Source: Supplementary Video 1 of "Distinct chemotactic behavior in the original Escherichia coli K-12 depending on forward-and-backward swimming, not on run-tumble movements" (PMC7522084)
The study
The authors compare ATCC10798, one of the original E. coli K-12 clones, with W3110, a K-12 derivative used as the wild type for chemotaxis. They examine how single cells swim, the shape and rotation of their flagellar filaments, the flagellar motor, and behaviour in liquid and in soft agar or agarose.

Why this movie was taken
It is part of the basic description of how the two strains swim in liquid. Live cells are filmed by phase-contrast microscopy, with no fluorescent marker. Two panels are side by side, labelled in the frames: ATCC10798 (left) and W3110 (right). Scale bar (top of the left panel) 20 µm. A clock at lower right of the right panel reads 0.0 in the first frame and 8.9 in the last; no unit is visible, but it is most likely seconds. The frame interval of this movie is not stated, and about half of the file's 600 frames are duplicates.

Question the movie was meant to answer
Do cells of each strain swim, and if so, how do they move and change direction, and does this differ between the strains?

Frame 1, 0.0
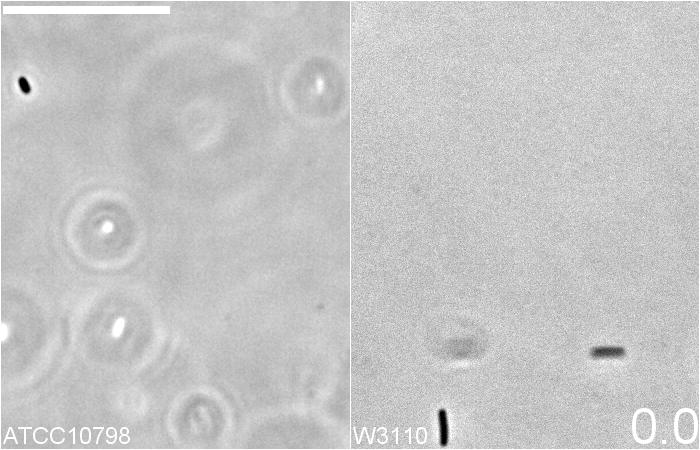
Each rod here is a single E. coli cell, which normally swims by turning several helical flagellar filaments, each driven at its base by a rotary motor powered by the inward flow of protons. From other work, when the motors turn counterclockwise the filaments bundle behind the body and push it in a smooth run. When the response regulator CheY is phosphorylated, it binds the motors and favours clockwise rotation; the bundle then loosens, and the cell tumbles and heads off in a new direction. The filaments are only about 20 nm thick and invisible in this phase-contrast view, so their action must be read from the paths of the bodies. The comparison asks whether ATCC10798 and W3110 both swim, and whether they reorient alike.

At clock 0.0, both strains are suspended at several depths: one ATCC10798 cell is sharply in focus while others show as bright cores with diffraction rings, and W3110 has one sharp rod, one slightly blurred and one faint. The focused ATCC10798 cell is about 2 µm long; the W3110 rods are nearer 4 µm if the scale is shared, perhaps reflecting growth stage. One still frame cannot separate swimming from drifting or stuck cells, so motility is still undecided for both.

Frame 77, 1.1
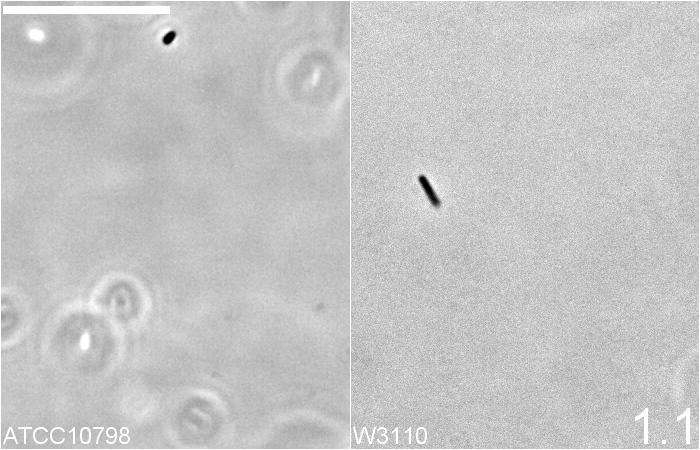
Both strains swim: their cells travel several body lengths in about a second along individual headings, which drift or shared flow cannot explain. The focused W3110 rod runs nearly straight along its long axis, covering roughly 28 µm by clock 1.1. That is about 25 µm/s if the clock is in seconds, the pace of a bundle of counterclockwise filaments. At the end it stops and its body swings aside, perhaps the start of a reorientation. Two other W3110 cells leave in opposite directions.

The focused ATCC10798 cell covers about 20 µm along a smooth arc while its body turns over continually, often lying across its path or seen almost end-on. So its body is steeply tilted to its thrust and probably rolls around the swimming axis as it counter-rotates; the curve could come from swimming near glass. Its longest pose stays close to 2 µm, so the body really is short, not just foreshortened. Several out-of-focus ATCC10798 cells shift little while changing orientation, through tumbling, weak thrust or movement in depth. No clear-cut tumble is resolved yet.

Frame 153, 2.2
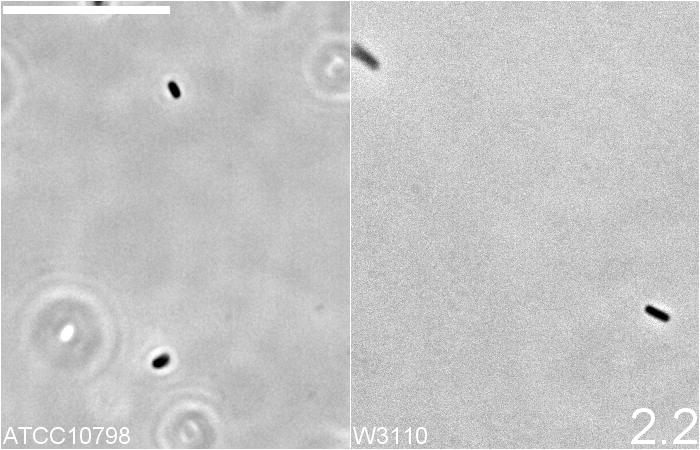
The focused W3110 rod goes through what looks like a tumble, then a new run. Between clock 1.1 and 1.3 it stops and drifts back about 1.5 µm while its body swings and one end tilts out of focus. It then leaves at about 25 µm/s on a heading only some 25° from the old one. That pause, swing and relaunch fits a brief switch of one or more motors to clockwise, followed by rebundling, though the filaments themselves are unseen. Near 2.0 it slows again, swings and tilts out of focus, probably a second reorientation. Its body looks bent at some moments and straight at others, as a slightly curved rod would while rolling. Another W3110 cell swims in at a similar speed.

The focused ATCC10798 cell instead turns back through a tight loop without a clear stop, at roughly 15 µm/s, its body turning over throughout. An off-axis bundle or nearby glass could bend its path. A second ATCC10798 cell comes into focus while travelling about 8 µm, so movement in depth explains part of its earlier weak displacement. Near 2.0 it turns sharply back on itself, by well over 100°, losing speed only briefly. Others still turn nearly in place.

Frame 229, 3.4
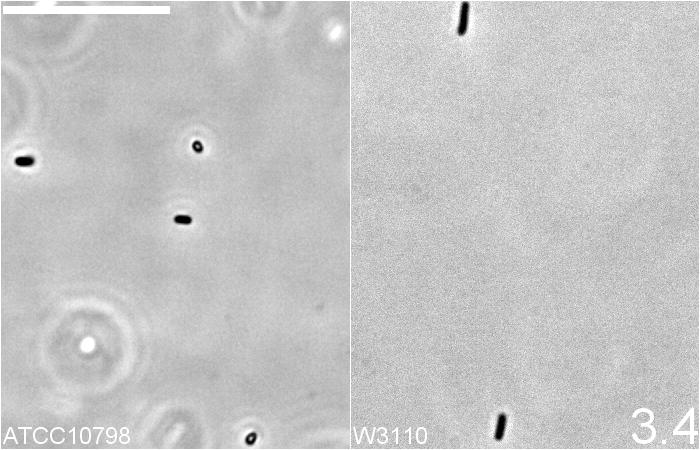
An ATCC10798 cell reverses: the one that has just looped stops near clock 2.36, then goes back about 150–160° from its incoming heading, building to about 17 µm/s (clock as seconds). The halt lasts roughly a tenth of a second and the cell retraces the end of its own path. A tumble could do this by chance, but backing up with the filaments still working together is at least as likely. Its body turns over just as much before and after, so body pose does not mark the switch.

Both strains also make sustained curved runs. The focused W3110 rod holds about 22–24 µm/s while its heading turns smoothly through more than 100°, its body close to its path, so its bundle probably pushes without a tumble. An ATCC10798 cell entering from the edge is just as fast and turns through about 100°; a slower neighbour bends the same way. These ATCC10798 arcs bend clockwise and the W3110 arc counterclockwise. Near glass, the counter-rotation of body and bundle is known to steer cells in circles. Opposite senses could therefore mean different glass surfaces, or bundles that turn in opposite directions.

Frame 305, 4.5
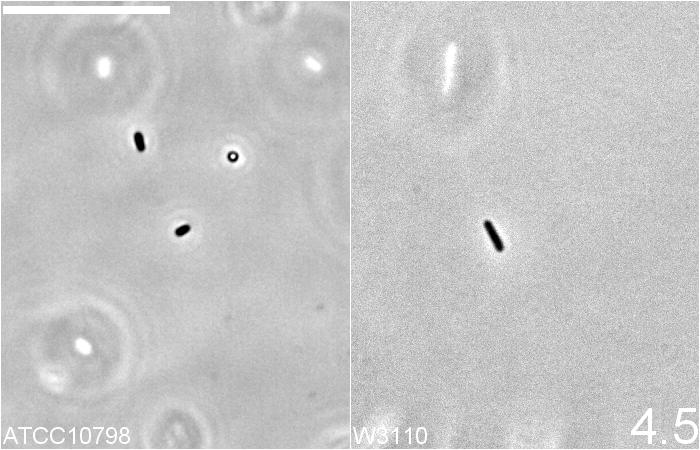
ATCC10798 cells now back up repeatedly. One swims about 7 µm at roughly 20 µm/s (taking the clock as seconds), turns through 150–165° near clock 3.8, and heads out about 10 µm. Near 4.47 it turns through about 170° and starts back along the track it has just made. Each turn takes about a tenth of a second and the cell regains most of its speed at once. Free-swimming E. coli tumbles turn cells by about 60° on average (PMC7326100), so two successive near-180° turns fit a thrust that flips sign better than random tumbling. A bounce off glass is unlikely to happen twice on one line.

Another ATCC10798 cell shuttles back and forth over about 2 µm, turning by more than 140° near 3.7, 4.0 and 4.3. It stays near focus, so this is not hidden movement in depth, and sticking to glass would not give repeated out-and-back legs. A third travels steadily at about 13 µm/s while its body turns over, so body flipping alone marks neither a tumble nor a reversal.

The focused W3110 rod runs about 27 µm along a gentle curve, slowing to about half speed near 3.8 without stopping, its long body close to its path.

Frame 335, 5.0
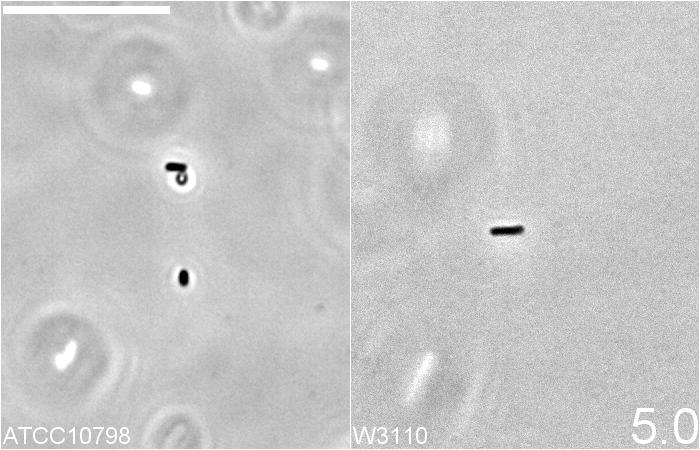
The focused W3110 rod now gives the clearest tumble so far. It advances just over 1 µm to clock 4.6, then stays within roughly 2 µm until 5.0 while its body swings widely, passes nearly end-on at 4.9 and ends lying almost flat along a new axis. The cell stays near the focal plane, so movement in depth is an unlikely cause of the stall. One or more motors probably switched clockwise and broke up the bundle, though brief sticking to glass remains possible. The long body can therefore tip fully, so its steadiness earlier probably reflects an intact bundle as well as its length.

The ATCC10798 cell that has just reversed swims on back along its old track at about 13 µm/s (clock as seconds), so the reversal was not a momentary twitch. It meets another ATCC10798 cell coming the other way, and their images touch at 5.0. The shuttling cell gets away on a run that reaches about 20 µm/s, then turns by roughly 110° near 4.9 and slows to about 8 µm/s. Elsewhere, a defocused ATCC10798 cell swims up through the depth of the sample until its image meets that of a second.

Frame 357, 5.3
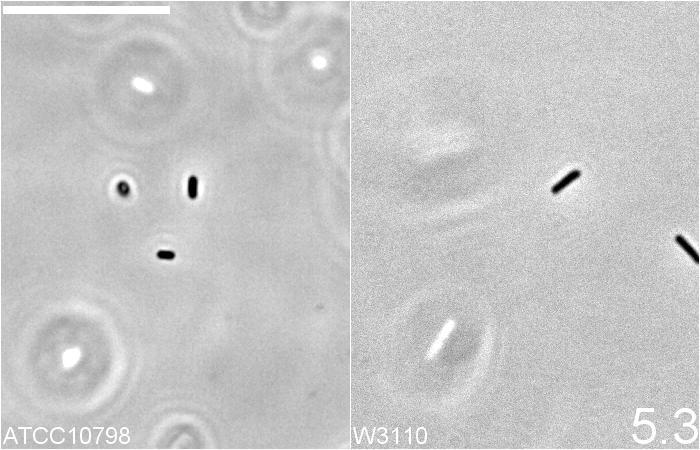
The focused W3110 rod completes its reorientation by launching a new run roughly 100° from the old one. It leaves at once and covers about 9 µm by clock 5.3, near 28 µm/s if the clock is in seconds, its body rocking by up to about 20° either side of its path. So prompt a return to full speed fits motors reverting to counterclockwise and the filaments rebundling, and makes sticking to glass a less likely cause of the pause. A second W3110 rod swims in, also lying along its path.

The two ATCC10798 cells whose images touched pass each other and keep their headings, without a rebound or sticking. One travels about 7 µm at roughly 20 µm/s while its body turns over many times a second, passing end-on again and again, so its body is steeply tilted to its thrust and rolls around the swimming axis. Its partner manages only about 9–10 µm/s. The third swims on at about 11 µm/s on the new heading it took near 4.9, its body still turning over. Defocused ATCC10798 neighbours tip in place without travelling; some may be tethered to glass.

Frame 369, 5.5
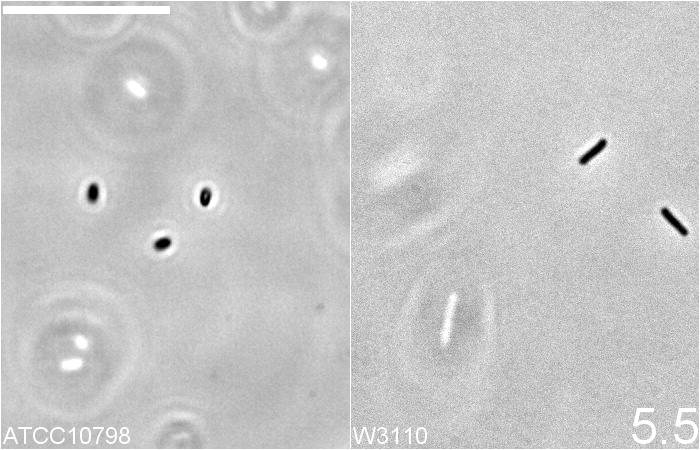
Both strains keep running, and the focused W3110 rod shows the body roll behind its wobble. It covers about 5 µm at roughly 28 µm/s, if the clock is in seconds, while its long axis rocks up to about 20° either side of a nearly straight heading. The body probably counter-rotates against a bundle set slightly off its axis, because rocking about a steady course at full speed does not fit a tumble. The rocking is too fast for these frames to give a reliable rate. The second W3110 rod swims at about 20 µm/s and rocks less.

One ATCC10798 cell is nearly as fast, about 20 µm/s, yet its body often lies across its path: the same roll, but with a far more steeply tilted body. Another makes about 12 µm/s. The third slows to about 8 µm/s and is almost stationary at the end of the interval, its body still turning over.

Near them, the two defocused ATCC10798 cells that had met now draw apart again, so they neither stuck together nor came from a division.

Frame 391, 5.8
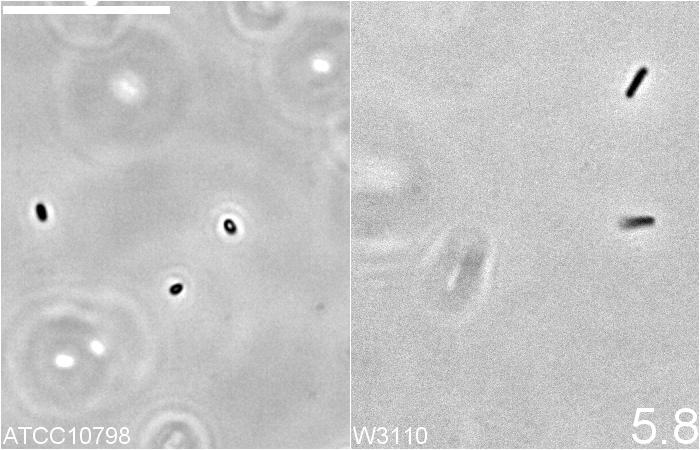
One ATCC10798 cell reverses cleanly while a W3110 rod reorients by a different kind of turn. The ATCC10798 cell, almost stationary at clock 5.45, goes off about 175° from its incoming heading and covers about 5 µm at roughly 17 µm/s, if the clock is in seconds. Its body turns over throughout. Backing up, with thrust turned round and the filaments still together, explains this better than a random tumble.

The slower focused W3110 rod turns through about 90° between 5.6 and 5.8, as its body swings and tilts until one end blurs. That fits a tumble caused by clockwise rotation, but no full stop is resolved, so a bump against glass is also possible. The faster rod covers about 10 µm at roughly 30 µm/s, still rocking about a straight course, so its bundle is probably intact.

The other two ATCC10798 cells hold their courses at about 13 and 20 µm/s, bodies flipping end-on and across their paths, as short bodies rolling around a steeply tilted thrust axis would. The defocused ATCC10798 pair closes up, then separates to about 4 µm, as two independent cells.

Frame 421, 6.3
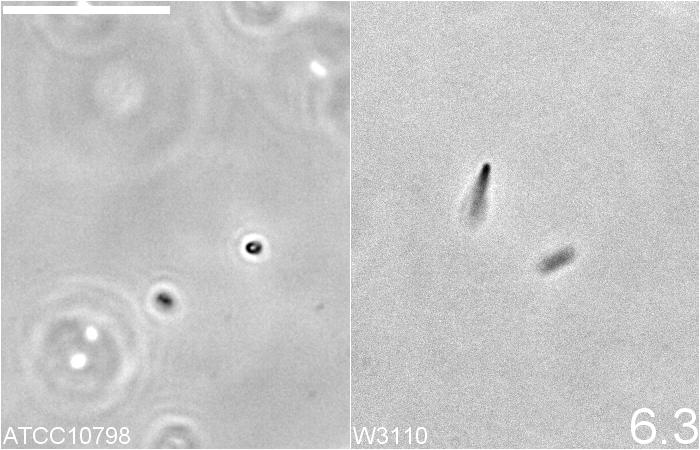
The ATCC10798 cell that last reversed now reverses again, while the W3110 rod that changed direction earlier settles into a new run. The ATCC10798 cell swims about 4 µm at roughly 19 µm/s, taking the clock as seconds, turns through about 150° near clock 6.0 and retreats at 13–16 µm/s, drifting out of focus. It is sharp at the turn and loses speed for only about a tenth of a second, so a long tumble does not fit. A flip of thrust with the filaments still together is the better reading, though a bounce or tight turn in depth remains possible.

The relaunched W3110 rod holds a nearly straight course at about 23 µm/s, which fits a rebundled propeller and strengthens the case for a tumble. Its faster neighbour leaves at about 28 µm/s. A third W3110 rod swims up through the focal depth, its leading end sharpening first.

Another ATCC10798 cell exits at about 19 µm/s as its body passes from across its path to end-on, so rolling explains its earlier sideways pose better than steady side-pushing. The remaining one makes only about 9 µm/s, flipping repeatedly.

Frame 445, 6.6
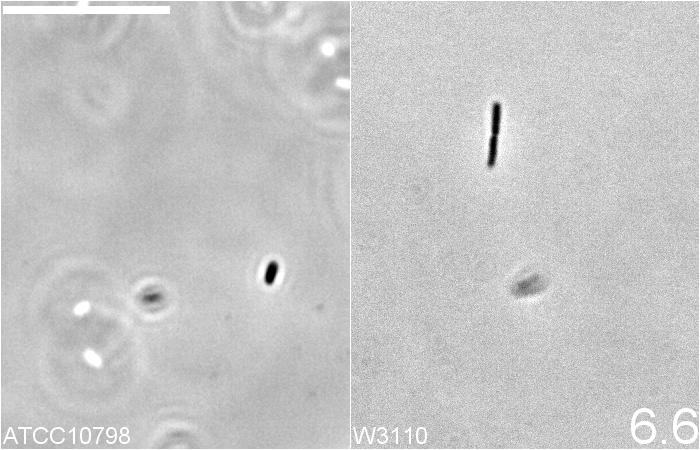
The longest W3110 rod is probably close to dividing, yet it swims as one unit. As it levels into the focal plane, its body proves to be about 7.5 µm long with a narrow mid-cell gap, where a septum is probably forming between daughters still joined. It covers about 7.5 µm almost straight along its axis, roughly 21 µm/s if the clock is in seconds, with little rocking. A coherent counterclockwise bundle fits this, and its length probably damps the wobble. It may be levelling because it has reached glass, though body rocking could contribute.

The blurred W3110 rod runs at about 23 µm/s to clock 6.5, then stalls, swings and shifts back slightly. This could be another tumble, though depth motion may contribute.

The focused ATCC10798 cell still flips repeatedly at only about 10 µm/s, its body steeply tilted to its path. The one that reversed is defocused and slow in plane; near 6.5 it turns back on itself once more by well over 100°, so reversing seems to be its habitual way of changing course. The defocused ATCC10798 pair closes to about 2 µm, then separates to about 6 µm.

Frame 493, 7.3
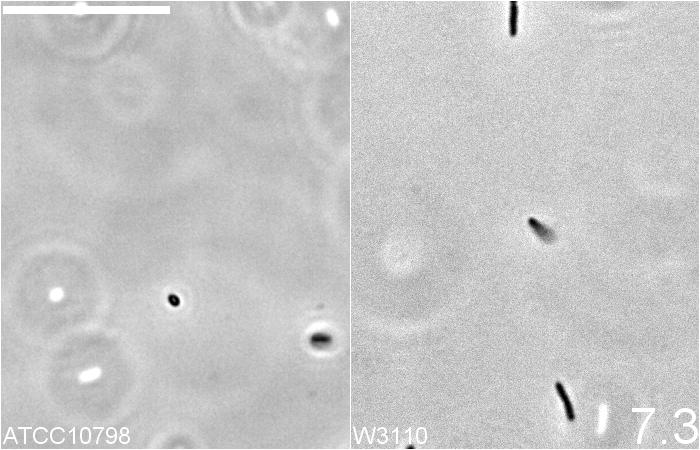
One ATCC10798 cell shuttles along a single line. It comes back into focus, moves about 2 µm, reverses by about 165° at clock 6.86, retreats about 2–3 µm, reverses again by about 172° near 7.1 and leaves over its old track. It is in focus with a turning body throughout, and each new leg starts within about a tenth of a second at 12–17 µm/s, if the clock is in seconds. Two such turns in a quarter of a second are hard to get from random tumbles. They fit motors that flip their rotation while the filaments stay together, so the cell is pushed, then pulled. The filaments are unseen, so this remains an inference. Its neighbour swims steadily at about 14 µm/s, its body flipping throughout, so not every ATCC10798 cell reverses often.

The stalled W3110 rod completes what is probably a tumble: it swings within about 1 µm until 6.9, shifts about 2 µm, then leaves after 7.0 at about 25 µm/s. Its body lies some 50–70° across this new path for a moment, perhaps while its bundle settles.

The dividing W3110 rod runs straight at about 20 µm/s, its mid-cell gap persisting. The defocused ATCC10798 pair is now about 10 µm apart.

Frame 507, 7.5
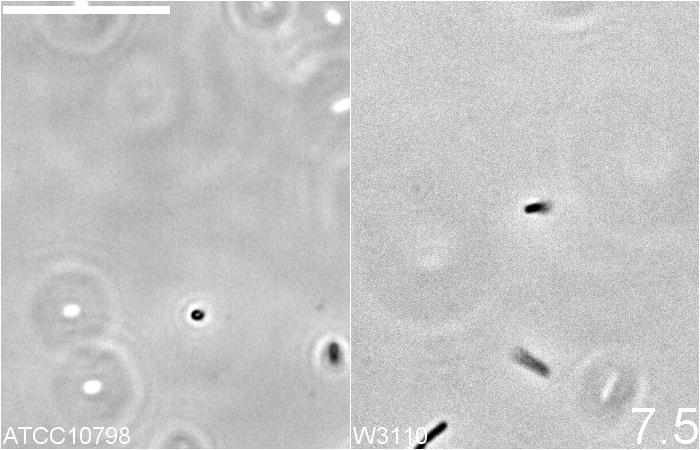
The W3110 cells keep swimming on separate headings, and two show how far body pose and travel can differ. The rod that lay across its path advances only about 2.7 µm, roughly 12 µm/s if the clock is in seconds, while its body swings about 50° until nearly perpendicular to its course. Slow progress without a stop suggests poorly aligned thrust or a partly opened bundle, rather than a full tumble. The rod below it covers about 6 µm at 25–30 µm/s, its heading bending and its leading end blurring, so it is probably swimming out of the focal plane. Another enters at about 23 µm/s.

The focused ATCC10798 cell holds about 15 µm/s while flipping end-on and back. A blurred one turns its body through about 90° yet still advances at about 11 µm/s, so it rolls or wobbles rather than clearly tumbling. The formerly overlapping pair also travels, at about 12 and 7 µm/s. These four cells move broadly the same way, so gentle flow may contribute, although their speeds differ and another cell stays put.

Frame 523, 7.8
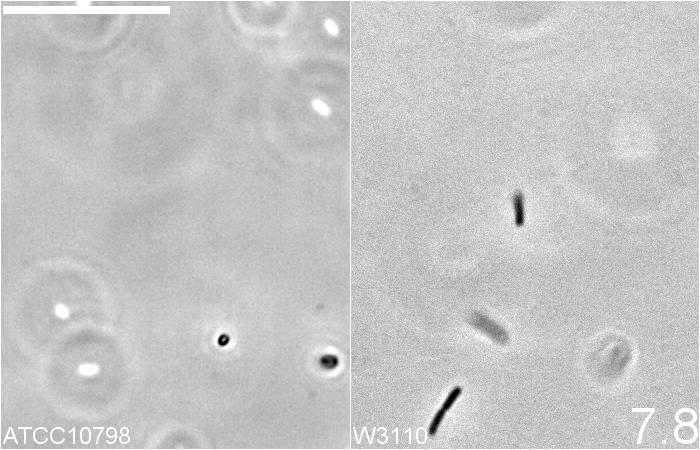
A W3110 rod now shows what is probably a full tumble, so its earlier slow, sideways progress looks like the onset of one. It shifts about 1.5 µm, then stays within 1 µm until about clock 7.7 while its body passes nearly end-on and settles roughly perpendicular to its starting pose. It then moves off again. Clockwise switching that opens the bundle would explain this.

Below it, a defocused rod keeps running at about 27 µm/s (clock as seconds), so its bundle is probably intact as it leaves focus. Another rod, about 6 µm long with a mid-cell gap suggesting a septum, swims at about 19 µm/s but rocks roughly 20° each way, so length alone does not suppress wobble.

The focused ATCC10798 cell runs at about 18 µm/s while flipping. The blurred one slows to about 5 µm/s as its body turns, perhaps tumbling. The ATCC10798 cells now head in different directions, weakening the idea of shared flow.

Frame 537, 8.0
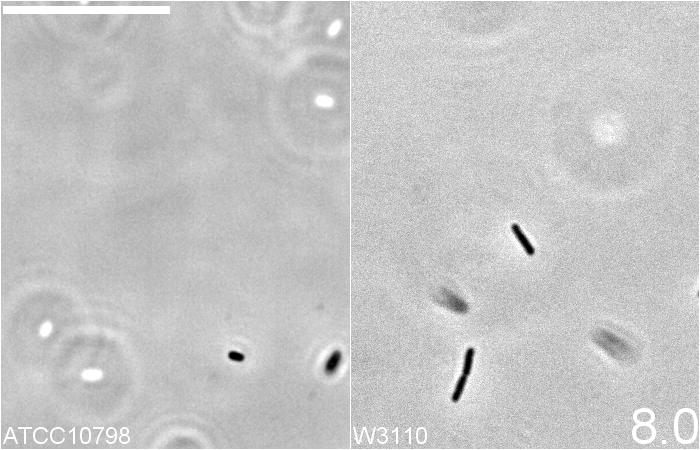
Relaunch follows the W3110 tumble while an ATCC10798 cell turns back on itself. The W3110 rod that had paused covers about 4 µm at roughly 20 µm/s (clock as seconds), levels into focus and lies within about 35° of its path, as expected once its filaments rebundle. Its defocused neighbour runs at about 25 µm/s but rocks widely, so its bundle is probably intact though off-axis. The septating rod travels at about 22 µm/s, and its two halves meet at a slight angle whose bend switches sides. A fixed kink viewed as the body rolls would do this, as would a flexible septum. A blurred W3110 rod turns sharply over about 2 µm, perhaps tumbling, though it may also be moving in depth.

The focused ATCC10798 cell runs about 2 µm at roughly 20 µm/s to clock 7.9, then turns through about 145° and starts back at only 6–8 µm/s, its body end-on just after the turn. This looks like another reversal, though the slower return leaves a tumble open. The cell that slowed earlier keeps turning within about 1 µm, which fits a prolonged tumble or attachment to glass. A defocused neighbour travels about 3 µm, while the one beside it barely moves.

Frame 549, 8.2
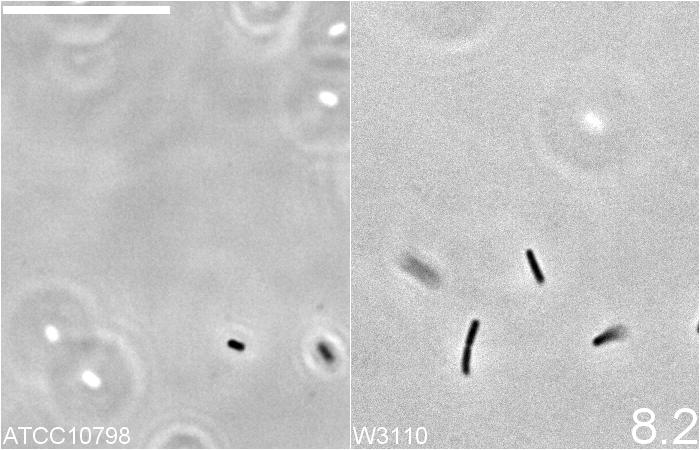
The relaunched W3110 rod now holds a run after its tumble. It travels about 3.5 µm at roughly 19 µm/s (clock as seconds), its body aligned within about 10–15° of its path, so its filaments have probably rebundled nearly on axis. The blurred W3110 rod instead stays within about 1 µm while its body turns and one end comes into focus, strengthening the case for a continuing tumble over a simple curved run. The septating rod covers about 3.5 µm and its defocused neighbour about 5 µm, both rocking about their headings as their propulsion continues.

The focused ATCC10798 cell goes on backing up over its last track, about 1.3 µm at only 7 µm/s. It moves steadily, so this is weak backward thrust more than tumbling in place, although part of its motion could be in depth. The ATCC10798 cell at the edge shifts about 1 µm and slightly out of focus while its body turns through roughly 90°, which argues against firm attachment to glass and fits a prolonged tumble or a partly opened bundle.

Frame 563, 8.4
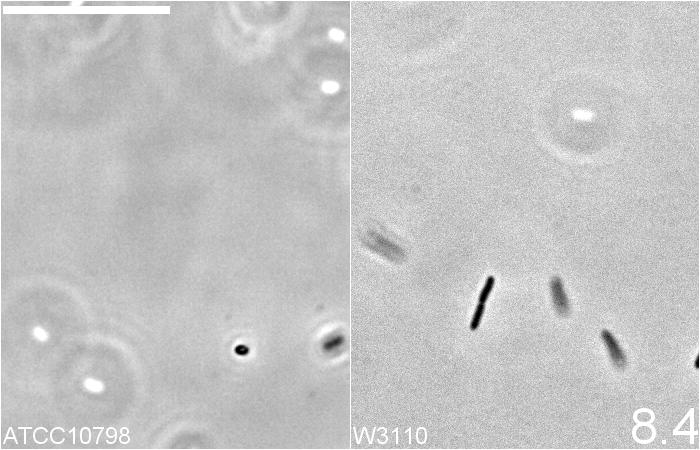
The W3110 rod suspected of tumbling completes a large reorientation. It stays within about 1 µm until about clock 8.3 while its body turns through roughly 80–90°, then shifts about 1 µm along its new axis, perhaps the start of a relaunch. Its sharper end also changes, so it tilts in depth as it turns. This strengthens the case for a clockwise switch that opens the bundle over a simple curved run.

The previously relaunched rod keeps swimming at about 21 µm/s (clock as seconds), its leading end blurring before the rest as it dives out of focus. The septating rod and its defocused neighbour hold about 25 µm/s, so their bundles probably remain intact.

The focused ATCC10798 cell ends its slow retreat and reverses once more: near 8.26 it turns through 165–180° and starts back towards where it came from, already at about 16 µm/s. Its small net shift over the interval is thus two opposite legs, not a halt. The edge cell shifts about 1.5 µm as its body turns through roughly 90°, again arguing against firm attachment.

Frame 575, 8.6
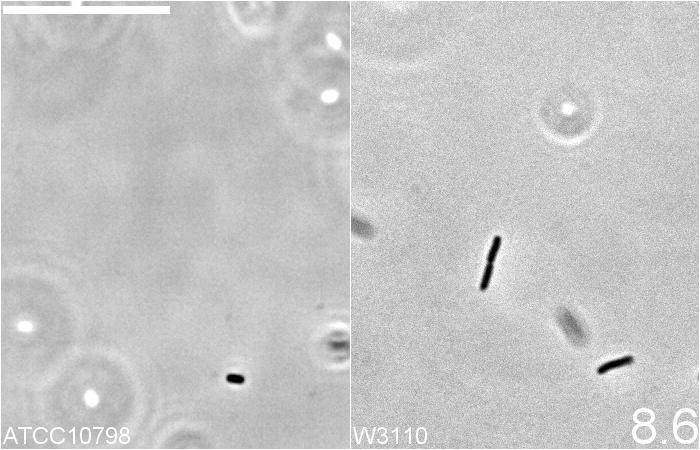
The focused ATCC10798 cell is back at full speed after its second reversal in under half a second. It travels about 3.4 µm on a nearly straight course at roughly 20 µm/s (clock as seconds), past the place where it first turned back. So the slow leg between was a brief retreat, and the filaments keep giving directed thrust through the sequence. Its body flips throughout and ends lying across the path, as a short body rolling around a steeply tilted thrust axis would. The edge cell still flips within about 1 µm.

A W3110 rod with one end blurred turns steadily through about 85° in one direction, unlike rocking, and levels into focus while shifting only about 2 µm. A tumble fits best; contact with glass could also turn it. The blurred rod above it swims at about 20 µm/s, still rocking.

The septating W3110 rod swims at about 28 µm/s, and the same sequence of tilt and bend recurs twice. That favours a fixed kink seen as the body rolls over a flexing septum; the apparent rate is near 11 Hz. A strongly defocused W3110 cell's ring narrows, so it is probably swimming toward the focal plane.

